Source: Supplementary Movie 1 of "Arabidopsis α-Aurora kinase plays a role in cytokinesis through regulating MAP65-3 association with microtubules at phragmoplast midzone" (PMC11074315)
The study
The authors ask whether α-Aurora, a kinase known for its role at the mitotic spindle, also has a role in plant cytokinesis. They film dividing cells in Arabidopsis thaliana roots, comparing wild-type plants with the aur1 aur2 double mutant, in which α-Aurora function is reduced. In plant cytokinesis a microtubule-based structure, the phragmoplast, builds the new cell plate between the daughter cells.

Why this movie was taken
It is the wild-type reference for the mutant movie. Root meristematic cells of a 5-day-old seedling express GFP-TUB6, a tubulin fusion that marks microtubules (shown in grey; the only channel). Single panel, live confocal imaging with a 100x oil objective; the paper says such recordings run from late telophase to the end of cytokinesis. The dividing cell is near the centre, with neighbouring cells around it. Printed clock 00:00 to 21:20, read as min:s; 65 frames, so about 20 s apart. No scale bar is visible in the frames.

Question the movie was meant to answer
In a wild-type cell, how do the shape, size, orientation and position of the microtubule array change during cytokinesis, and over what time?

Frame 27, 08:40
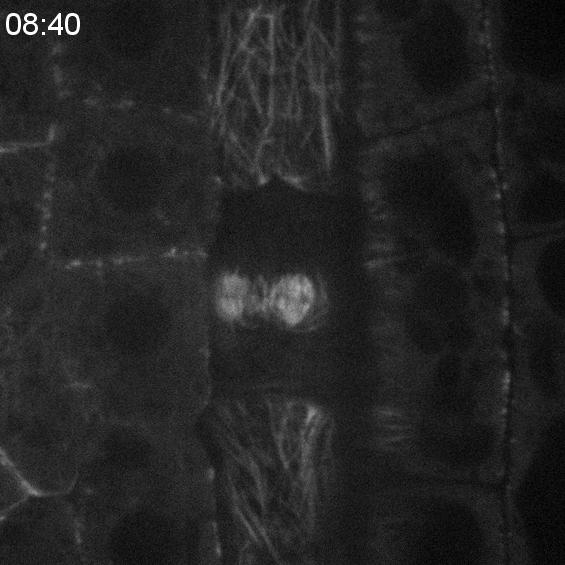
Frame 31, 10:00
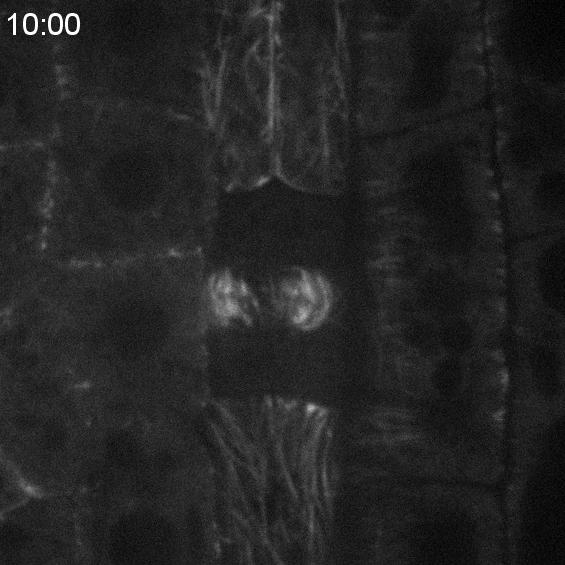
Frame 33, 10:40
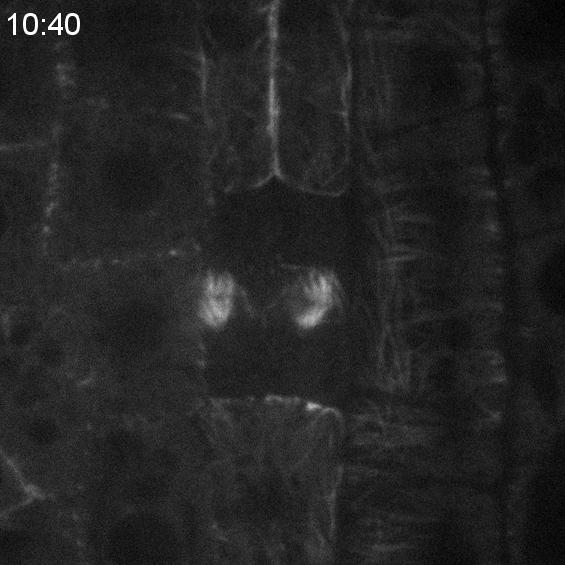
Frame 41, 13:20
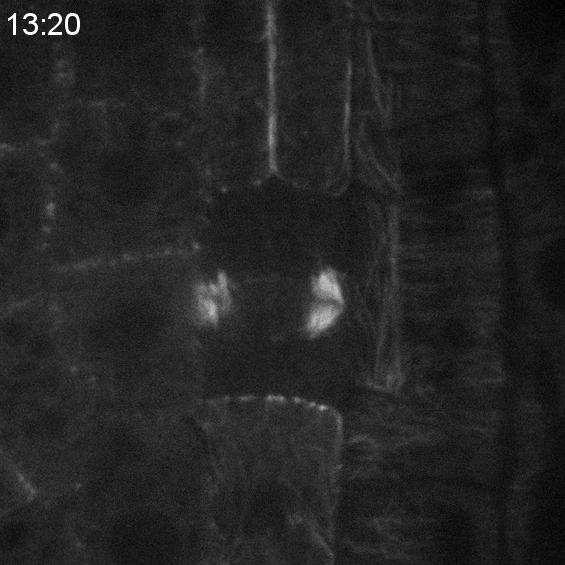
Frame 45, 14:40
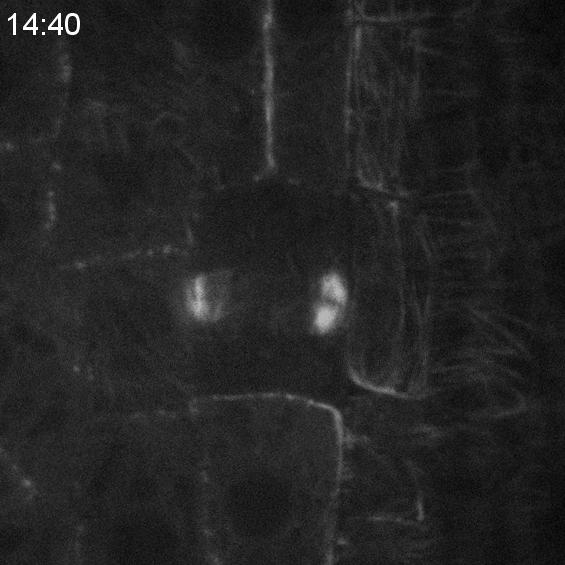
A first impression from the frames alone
Phragmoplast may be open on the near face and lag in depth (a C rather than a ring). Seen: at 08:40-09:40 the neighbours in the same file are cut at or near their cortical arrays, yet the dividing cell already shows two lobes with a sparse core. At 15:40-18:00 the cell below is cut through its dark, presumably nuclear centre and the dividing cell looks widest, yet a GFP-TUB6 band crosses the core at the height of the lobes. Inference: a symmetric ring cut near the front cortex should give an almost continuous arc, and cut at mid-depth should give two separate lobes. The movie shows nearly the opposite, though at different times. The array may have started nearer the front face and opened there first, leaving a lagging back arc still near mid-depth. Polarised plate growth is known in some plant cells. Alternatives are new polymer over an unfinished plate, out-of-focus light from a back arc, or a dividing cell whose depth differs from its neighbours'.

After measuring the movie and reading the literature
Apparent C-shaped phragmoplast fits a refocused ordinary ring
In the one cell filmed, the focus moved up and down while the new wall was built, and the wall-building array looks fuller and narrower near the cell's surface than deeper in, which fits an ordinary ring better than one already open on that side.

What could not be tested comes first: this is one cell without a z-stack, plate marker or membrane marker, with one excursion of focus each way. Whether its ring is closed is therefore inferred.

A phragmoplast begins as a disc of microtubules and becomes a ring as its centre empties behind the expanding edge. The first reader saw two lobes when neighbours were cut near their cortex and a band across the centre when they were cut at mid-depth, and proposed a C open on the near side.

The focus did move. With the dividing cell masked out, its neighbours separate cortical frames (24-30), intermediate frames and deep frames (46-57). Both appearances are real, but the contrast was overstated: the centre still holds 0.47-0.64 of lobe intensity at the cortical plane, against 0.10-0.25 in the deep band.

The main comparison is the cortical excursion. The array measures 5-15 px narrower than its trend there. As focus leaves, its width goes from 102 to 125 px in two frames, and the centre falls from 0.49 to 0.12 of lobe intensity in four. Time alone could have done this, so it was tested: adding depth improves the fit in 3 of 3 frame windows, strongly for width and ratio and less so for raw core brightness. A rank test of raw core over frames 8-43 was null (p 0.23). A narrower, fuller section near the cortex is what a closed ring gives; an opening on that face predicts the reverse.

Deeper, the centre fills slightly, partly with depth and partly with time. At matched depth the core rises in every pair compared (frame 47, 10.2; frames 54-55, 14-16), which partly meets the reader's own refutation condition. Loose strands suggest late polymer, but its origin is untested. The span does not shrink with depth (p 0.23) and the tail is one-sided, so a symmetric rear arc is not shown and a tilted ring remains possible.

Other movies add limited support. The only 3D control phragmoplast is a closed ring. A faint, fading centre between lobes appears in 3 of 3 tubulin movies at roughly steady focus, two of them not wild-type in Aurora or MAP65-3.

The source figure has no panel from the deep interval. A ring that becomes discontinuous after uneven attachment is already published in this tissue (PMC10355833).

Conclusion, for this cell: the reversal is best explained by refocusing through an ordinary, clearing ring, at about 70%. A late tilted or broken ring cannot be excluded.

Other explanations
1. New or residual polymer over the plate in deep, late frames. About 60% as a contributor, about 10% as sole cause. For: rise at matched depth in every pair compared, strands in frames 57-61. Against: a depth term remains.
2. Out-of-focus light from a rear arc. About 50% as a contributor. For: weak band with little midline structure. Against: striations in the left tail in frames 48-50.
3. C open at the near face with a lagging rear arc. About 8%. For: the deep fill. Against: fuller core and narrower span at the cortical plane.
4. Tilted or off-centre ring, attaching unevenly and becoming discontinuous late. About 20%, overlapping with the best explanation. For: one-sided left tail. Not testable without a plate marker.
5. Time alone. Unlikely for span and ratio (AICc gains of 21 or more from depth); less firmly excluded for raw core (gains of 7-17).
6. Dividing cell at a different depth from its neighbours. Possible, not testable: it has no cortical array.
7. Bleaching, splicing or saturation. Unlikely: frame differences are even and the core rises while lobes fall. The 255 maxima in a check were searched over an area that includes the printed clock, so lobe saturation was not separately tested; mean lobe excess is about 70-115.

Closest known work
PMC10355833 (passages opened): Arabidopsis root meristem in 3D and time. The phragmoplast goes from a ring to a discontinuous phragmoplast after the cell plate attaches on one side; attachment is not synchronous around the edge. Same tissue, same open-ring shape. Differs: plate/membrane markers and transverse views, and the break follows attachment rather than appearing early at 08:40. Nothing is left as new here once the early near-face opening is dropped.
PMC11074315, the source (opened): closed ring in 3D, residual interior microtubules.
PMC4171706, PMC7866812, PMC4712874: search results only, not opened. Polarised cytokinesis in vacuolated cells is remembered background; the search gave no direct match.

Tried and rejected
Looked for the C by comparing core filling at cortical and intermediate planes: the sign is opposite to the prediction. Time-only models of the opening: worse than time plus depth in every window. Depth-only and time-only accounts of the deep band: both terms are needed. Fixed row bands in checks missed the array and were discarded. Automated lobe ratios in S2, S9 and S14 are valid only where two lobes are found. In S9 frames 61-91 the ratio falls from 0.34 to 0.07, covering the 0.10-0.25 seen here. Near versus far face from tissue layout: suggestive only.

